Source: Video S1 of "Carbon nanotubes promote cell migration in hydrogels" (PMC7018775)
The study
The authors mix carboxylated multiwalled carbon nanotubes at several concentrations into an injectable glycol chitosan hydrogel crosslinked with glyoxal, and test how this affects recruitment, migration and adhesion of immortalized human vocal fold fibroblasts.

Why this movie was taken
It is the control of the cell recruitment assay, with hydrogel containing no nanotubes. A cell-free 50 µl droplet was gelled in a well of an 8-well slide, then covered with a suspension of fibroblasts labelled with the dye Vybrant DiI (orange; it marks the cells, and the gel itself is not stained). After 24 h of incubation, the border of the droplet was filmed by confocal microscopy. Single panel; neither the gel nor its edge is labelled in the frames, so which side is gel is not certain. The printed clock runs from 0 to about 13 h 29 min; about 29 distinct images, so roughly 29 min apart (inferred). Scale bar 100 µm.

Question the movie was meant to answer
Do the cells around a nanotube-free droplet change position over time, and if so in which direction and how far?

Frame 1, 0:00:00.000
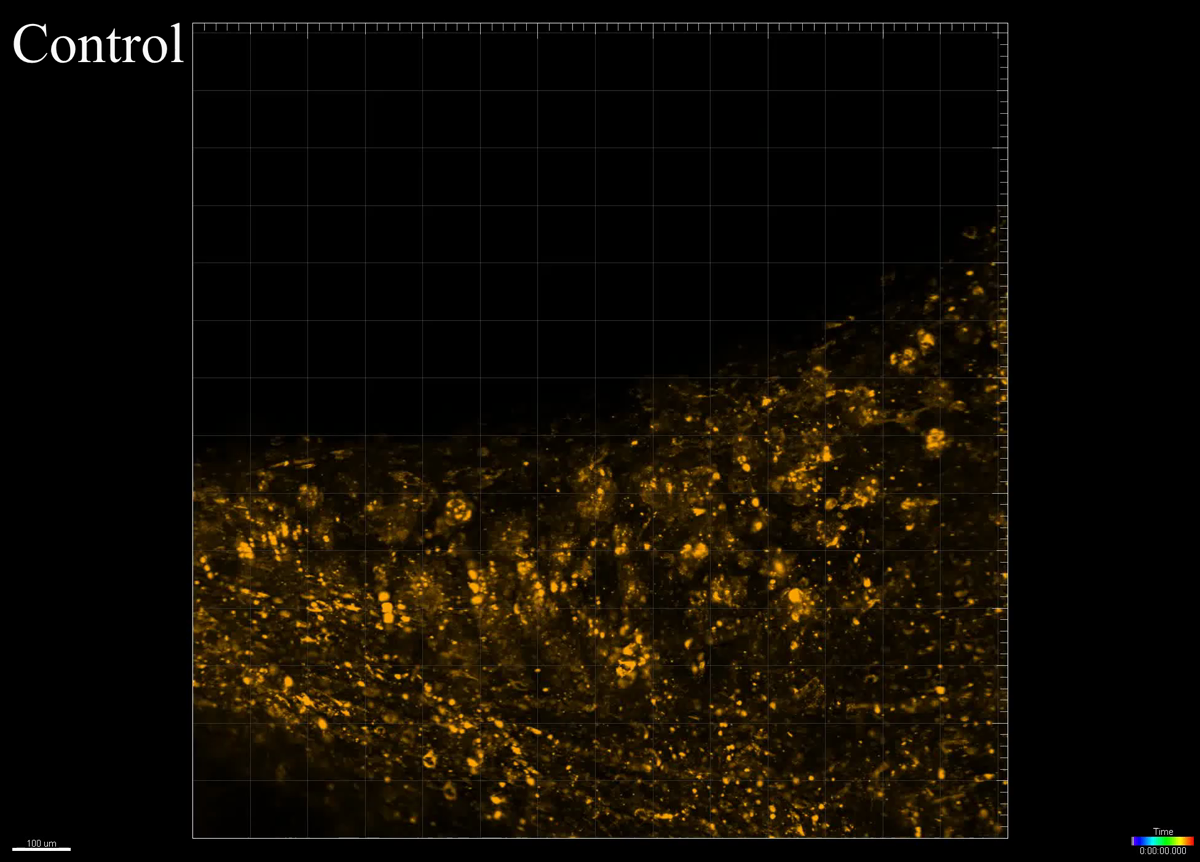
The system is a population of human vocal fold fibroblasts meeting a soft, initially cell-free glycol chitosan gel, held together by glyoxal bridges between the polymer's amines. Fibroblasts normally attach through integrins to adsorbed or self-secreted matrix proteins, then crawl by pushing out actin-driven protrusions and pulling with myosin. In injured vocal folds, such recruitment lets cells populate an implant and rebuild matrix. This control asks how far they move without nanotubes.

DiI sits in membranes and is gradually endocytosed, so it reports cell bodies and their vesicles but not adhesions, and cannot by itself prove viability. After 24 h together, the fibroblasts form a dense, uneven population ending at an oblique border, beyond which almost no labelled cells appear; that empty zone could be uninvaded gel, or space outside the gel or imaged depth. The population also ends at a second edge, in the corner of the field farthest from this border. Many cells are compact, and some gather in clusters roughly 50–80 µm across, suggesting cell–cell adhesion rivals attachment to the substrate. Others, deeper in the population and sparsely along the border, are elongated, often roughly parallel to the edge.

In the flatter half, some rounded cells appear as rows of three or four near-identical copies, about 20 µm apart and stepping perpendicular to the border. These are probably single cells caught repeatedly while the layer slid during a depth scan, so the population may already be moving as one; true rows of cells cannot be excluded. Much of the fine punctate signal is probably vesicles, fragments or dye aggregates.

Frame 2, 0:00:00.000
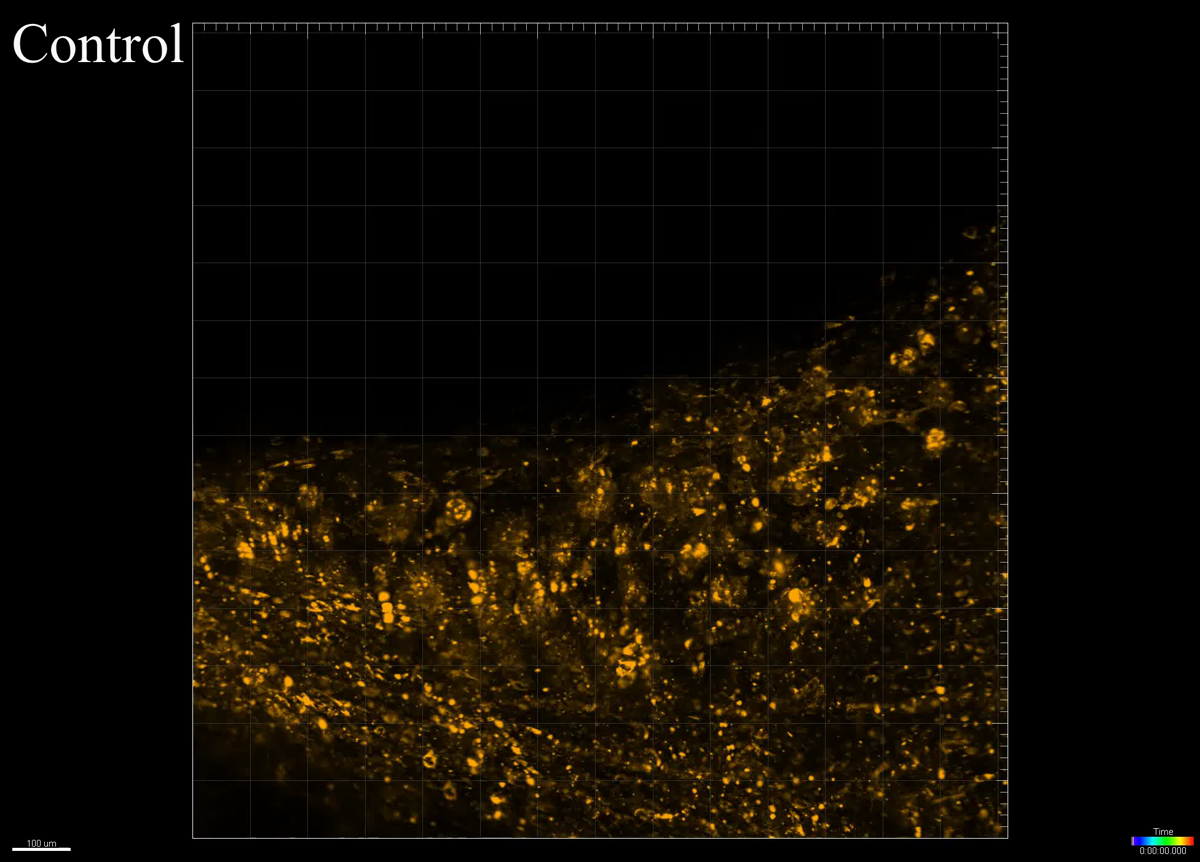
The fibroblasts show no change here, and none could be expected: the clock still reads 0:00, so this is the same time point shown again. Every cluster, rounded cell and elongated cell along the border keeps its place and shape. The stillness therefore says nothing about whether the cells are anchored, slow or motile; that test begins when the clock advances.

For scale, fibroblasts on stiff, adhesive surfaces commonly crawl at roughly 10–30 µm per hour, so one interval of about half an hour could shift an active cell by up to about a cell diameter. Rounded cells held in clusters, or cells with few integrin attachments to the soft chitosan, would probably move less.

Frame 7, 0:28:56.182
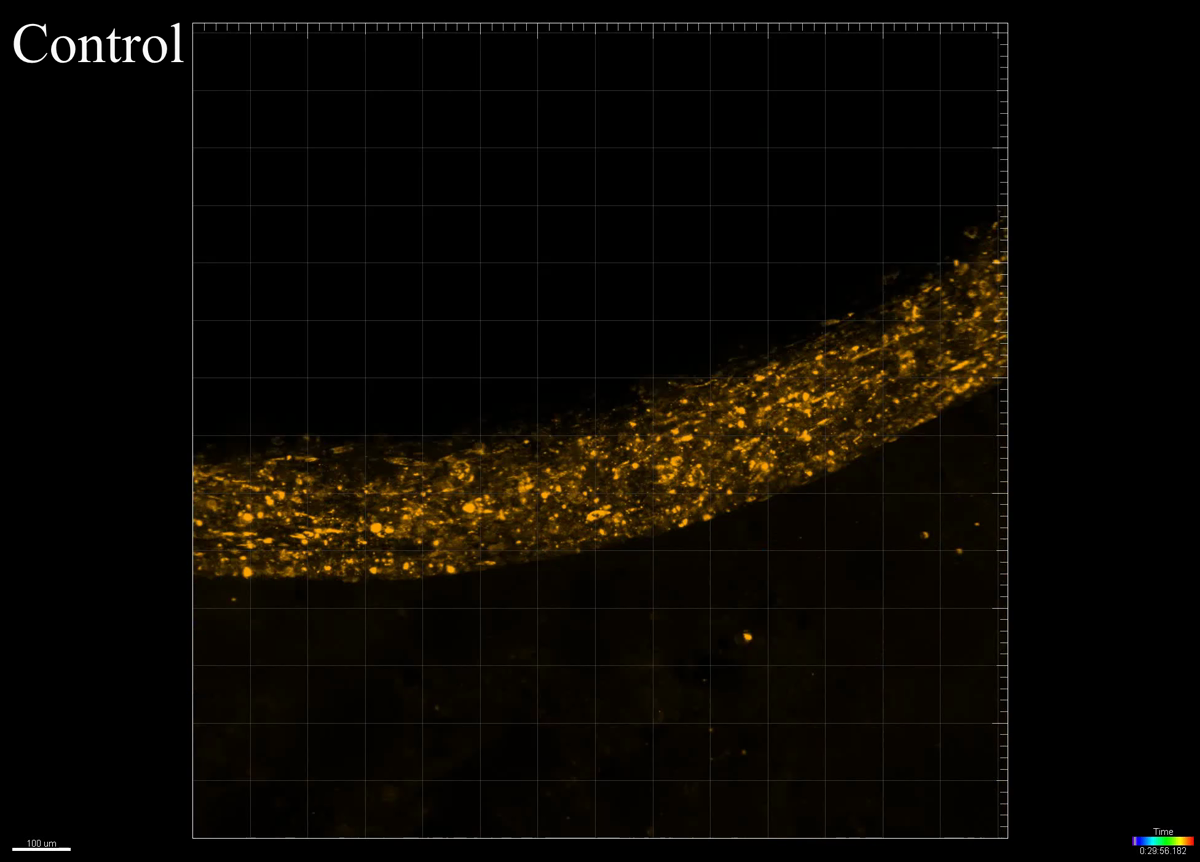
The fibroblasts have probably peeled off and retracted together as a connected sheet: a population that covered most of the field on its side of the border is now a dense band roughly 200–230 µm wide, with its long cells aligned along it. The outer border keeps its place, and recognizable cells there have moved at most about 10 µm, so that side seems anchored and simple drift is unlikely. One ring-shaped cluster inside the band, probably the same as before, lies about 65 µm nearer the border, as expected if displacement grows with distance from the anchorage. The far side now ends in a smooth, continuous curve, as a free edge under tension would, with only a few isolated cells beyond it.

Clearing several hundred µm in about half an hour is far too fast for individual crawling. In other work, dense 3T3 fibroblast layers peel spontaneously from their edges within 5–25 minutes when disturbed and shrink as they detach, even with actin remodelling or Rho kinase inhibited (PMC13274700). Stored tension carried through cell–cell contacts could therefore do this here, without fresh myosin contraction. My earlier expectation that clustered cells would move least does not hold if they were carried along. The wells with nanotubes clear over the same interval, so the gel's composition is not the cause. Some loss of loose cells or a focus change could still contribute. Nothing has entered the empty zone beyond the outer border.

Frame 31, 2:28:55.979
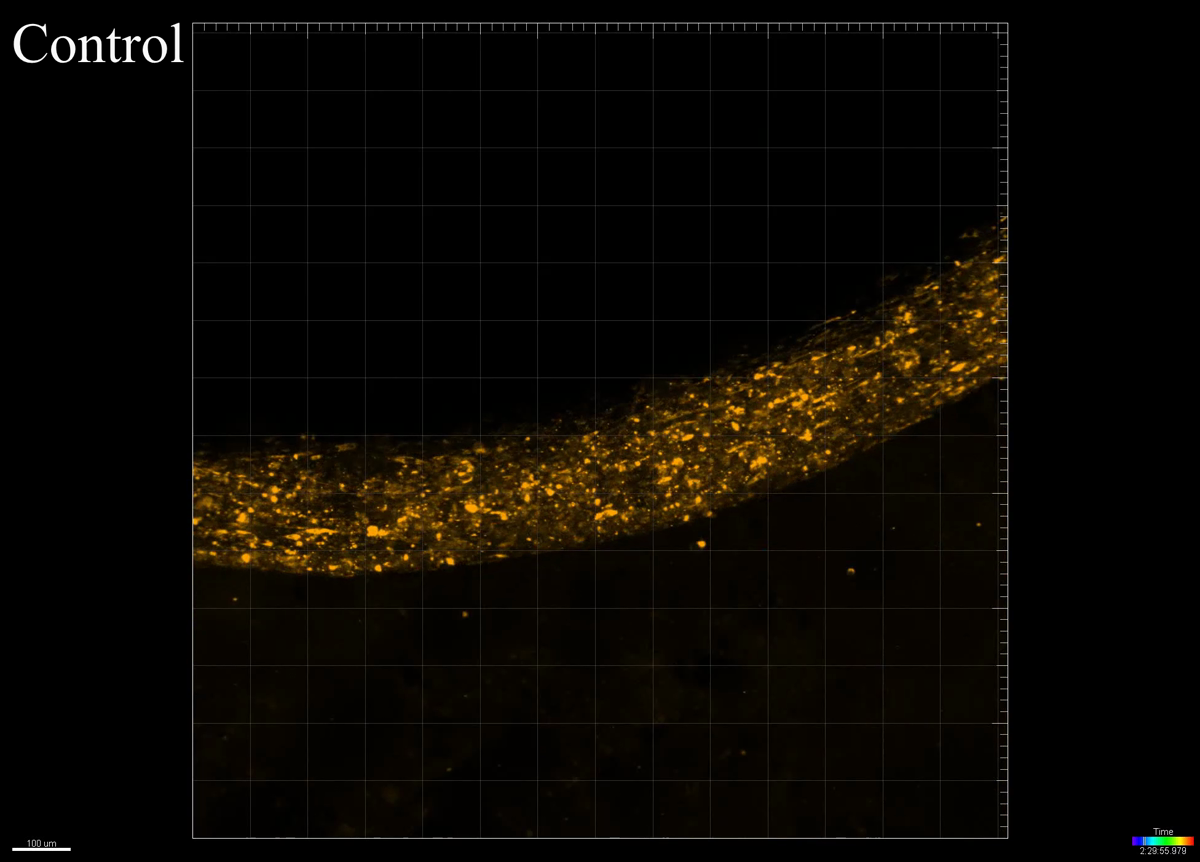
The fibroblasts now hold together as a band that compacts only slowly. Over two hours, recognizable clusters inside it keep their neighbours and the outer border stays put, while the inner edge creeps toward it, by roughly 5–17 µm on the side where the band runs flattest and about 5–10 µm elsewhere. Cells near that edge shift with it in places, as if carried by shared tension working against their anchorage. This fits a fast release followed by slow contraction, although gel relaxation could look similar.

Outside the band, a bright, rounded cell, probably the same one throughout, shifts about 50 µm and then some 160 µm toward the inner edge within an hour, then stops beside it. A smaller body glides about 200 µm every half hour along the cleared zone toward the flatter side, while three other isolated bodies stay fixed once settled. Such speeds rule out crawling, so the moving ones were probably loose and carried by fluid, and the bright cell has settled or attached. No cells have advanced beyond the outer border, so there is still no sign of directed invasion.

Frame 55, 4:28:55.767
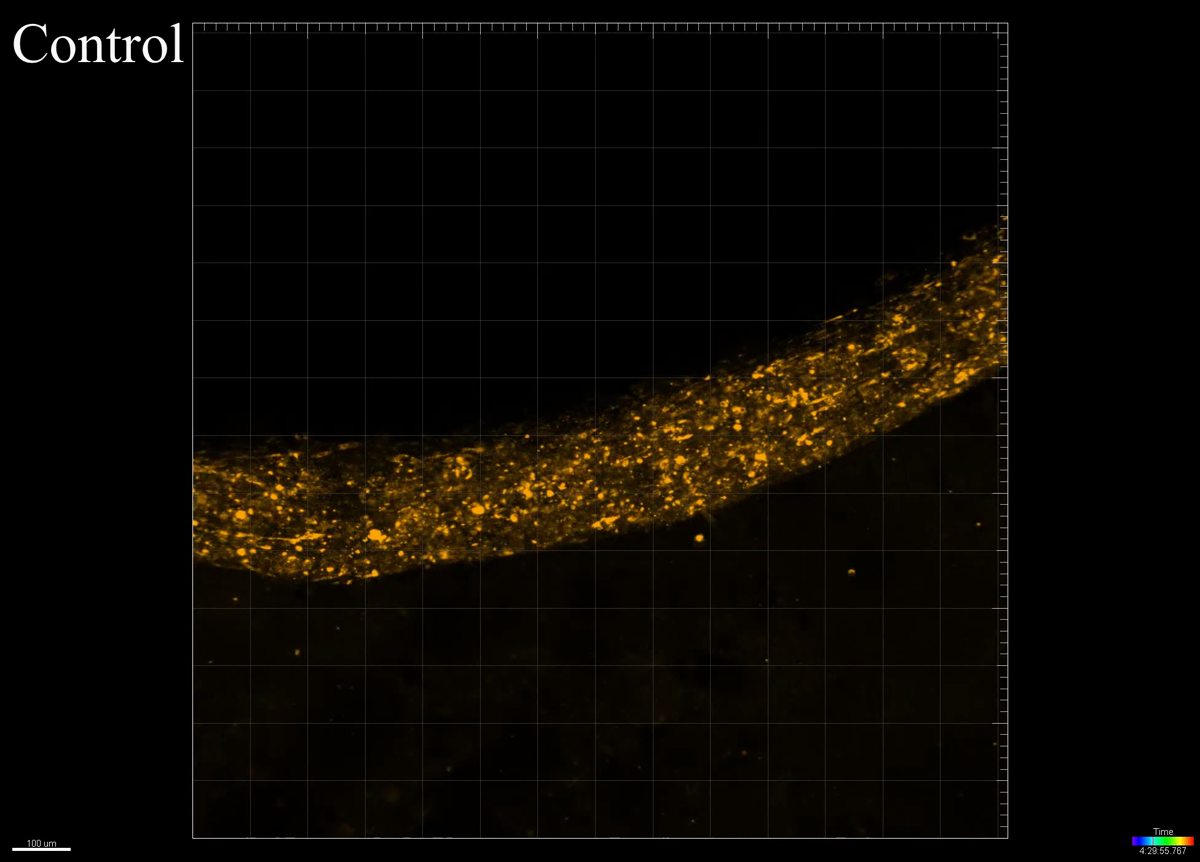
The fibroblast band is now being reshaped more than uniformly compacted. Over two hours its outer border and many interior clusters keep their neighbours, but the inner edge draws toward the outer border by roughly 5–15 µm on the steeper side, while the flatter side bulges outward by about 10 µm at one place. A large cluster near the bulge shifts slightly the same way. This qualifies my previous reading: the flatter side no longer contracts throughout. Unequal tension could pull the edge taut between firmer anchorage points, although local cell spreading or gel deformation could also do this.

The bright cell beside the edge stays still for about 90 minutes, then moves about 10 µm toward the band. A distant isolated cell barely moves, so this is unlikely to be drift; the cell has probably attached, and is either crawling or being pulled by the band. Another small particle, if the same one, travels about 300 µm within an hour and stops, too fast for crawling. No invasion across the outer border is visible.

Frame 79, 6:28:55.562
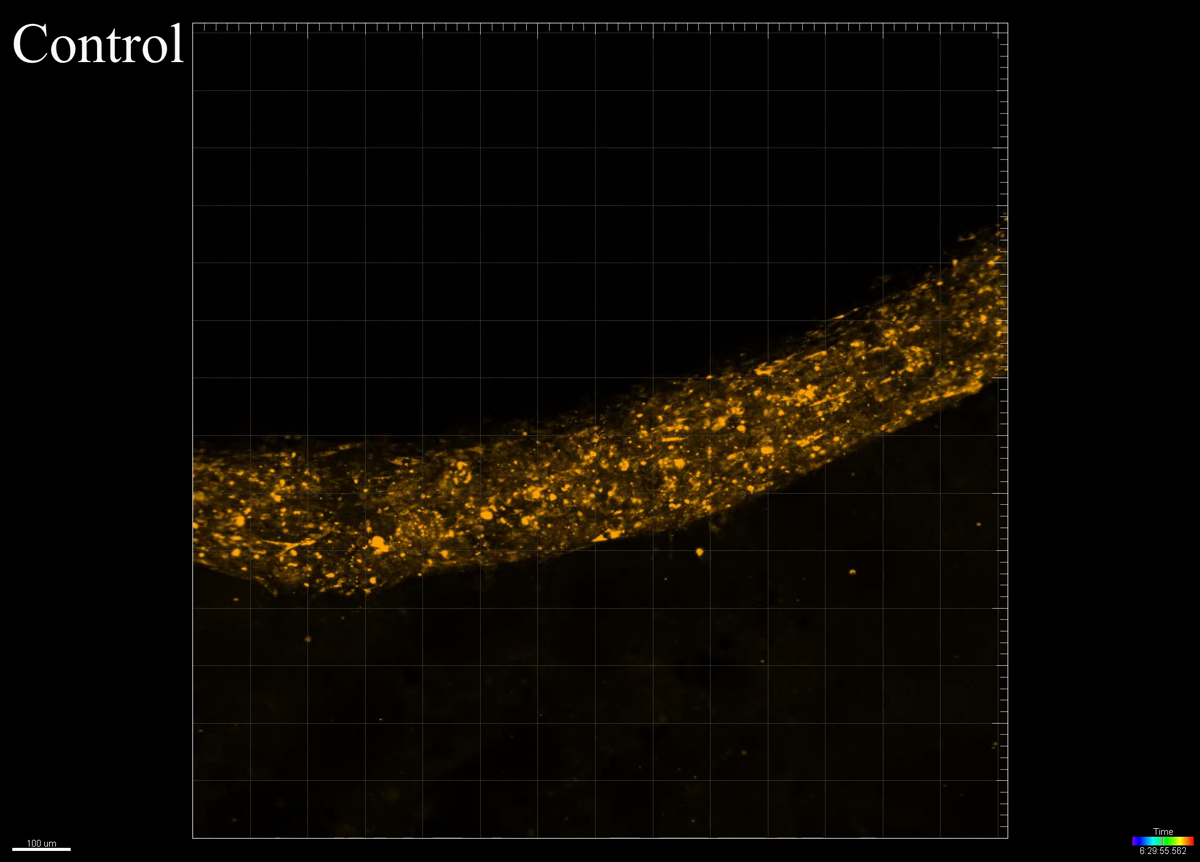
The fibroblast band has begun to widen: over two hours its inner edge moves away from the outer border by roughly 10–20 µm along the middle and flatter side, and by less, at most about 10 µm, on the steeper side. Inside the band, outward displacement grows steadily from none at the outer border to the most near the inner edge, so the whole layer is stretching rather than just its rim. A bright cluster on the middle edge moves outward with it, and the compaction I described earlier has given way to expansion. Faint, thin processes also extend from the edge there, probably protrusions of cells spreading into the cleared zone.

The bright isolated cell reverses too, moving about 25 µm away from the band, at a pace typical of crawling. It keeps step with the edge cluster, so fine processes or a shared, deforming substrate may couple them. A more distant cell stays fixed, ruling out whole-field drift, and another small body shifts a similar distance toward the band. Active spreading, relaxing tension and local gel deformation all remain possible. No cells advance beyond the outer border.

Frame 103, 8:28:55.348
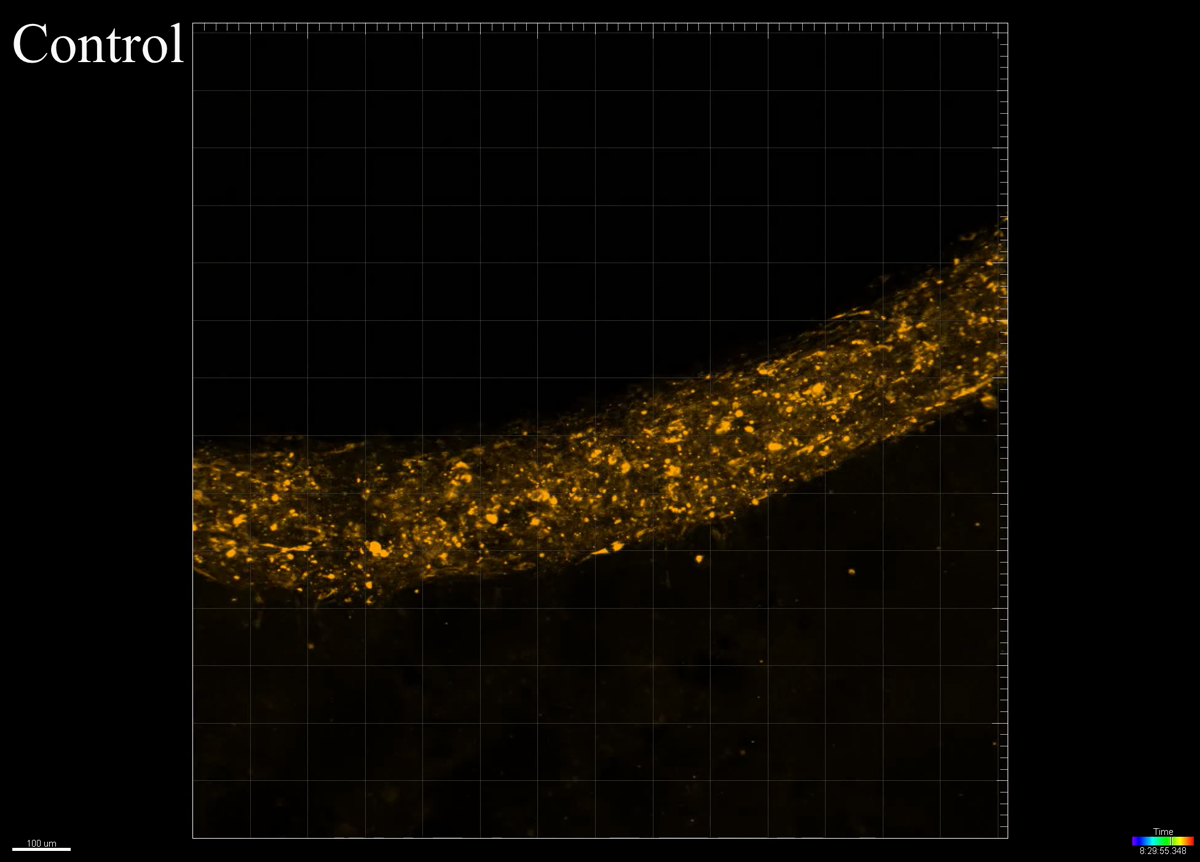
The fibroblast band keeps widening, and the steeper side, slower before, now advances about as fast as the rest. Over two hours its inner edge moves roughly 10–20 µm into the cleared zone along most of its length, while the outer border scarcely moves. A pointed cell cluster at the middle of the edge advances steadily by about 20 µm, and a rounded cluster on the steeper side begins to bulge from the edge. In the steeper half, interior cells also glide together some 10–16 µm along the band toward its steep end, still beside the same neighbours, so the layer shears as well as stretches. At 5–10 µm per hour this suits fibroblasts spreading and crawling together, but relaxing tension or gel creep could also stretch and carry them.

The bright isolated cell moves only about 10 µm, mostly in the first half hour, while the edge continues toward it. That weakens my suggestion that cell and edge move as a coupled pair. A more distant cell stays fixed, again arguing against drift. Faint processes remain along the advancing edge, and no invasion crosses the outer border.

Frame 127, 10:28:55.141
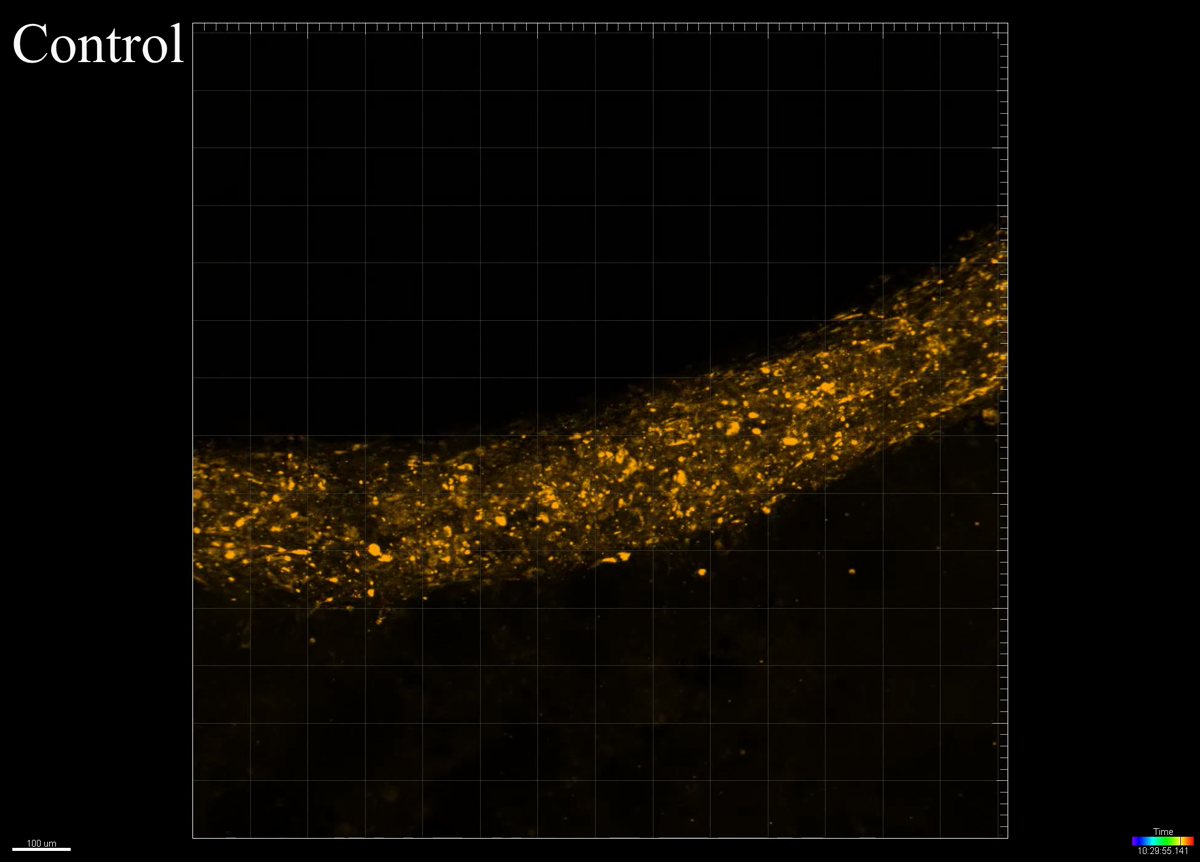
The fibroblasts keep moving as a sheared, cohesive population while they push out at the margin. Over two hours cells at the outer border barely move outward, while in the steeper half interior clusters glide 15–30 µm along the band and clusters at the free edge advance about 20–25 µm, still beside the same neighbours. The large clusters on the flatter side shift much less. Outward motion grows from the outer border to the free edge, as anchorage on one side and traction from spreading cells on the other would probably give. The glide along the band is instead fastest in the band's interior, so edge cells alone cannot be pulling it; interior cells may crawl along their aligned axis or pull on each other. A creeping gel surface carrying its cells could contribute too.

A small cell group on the flatter side emerges roughly 35 µm into the cleared zone, suggesting individual protrusion or crawling.

The bright isolated cell again retreats about 23 µm, nearly matching the edge cluster behind it, so my weakening of the coupling idea was premature. Both could equally be crawling independently. The distant cell remains fixed, and no cells invade beyond the outer border.

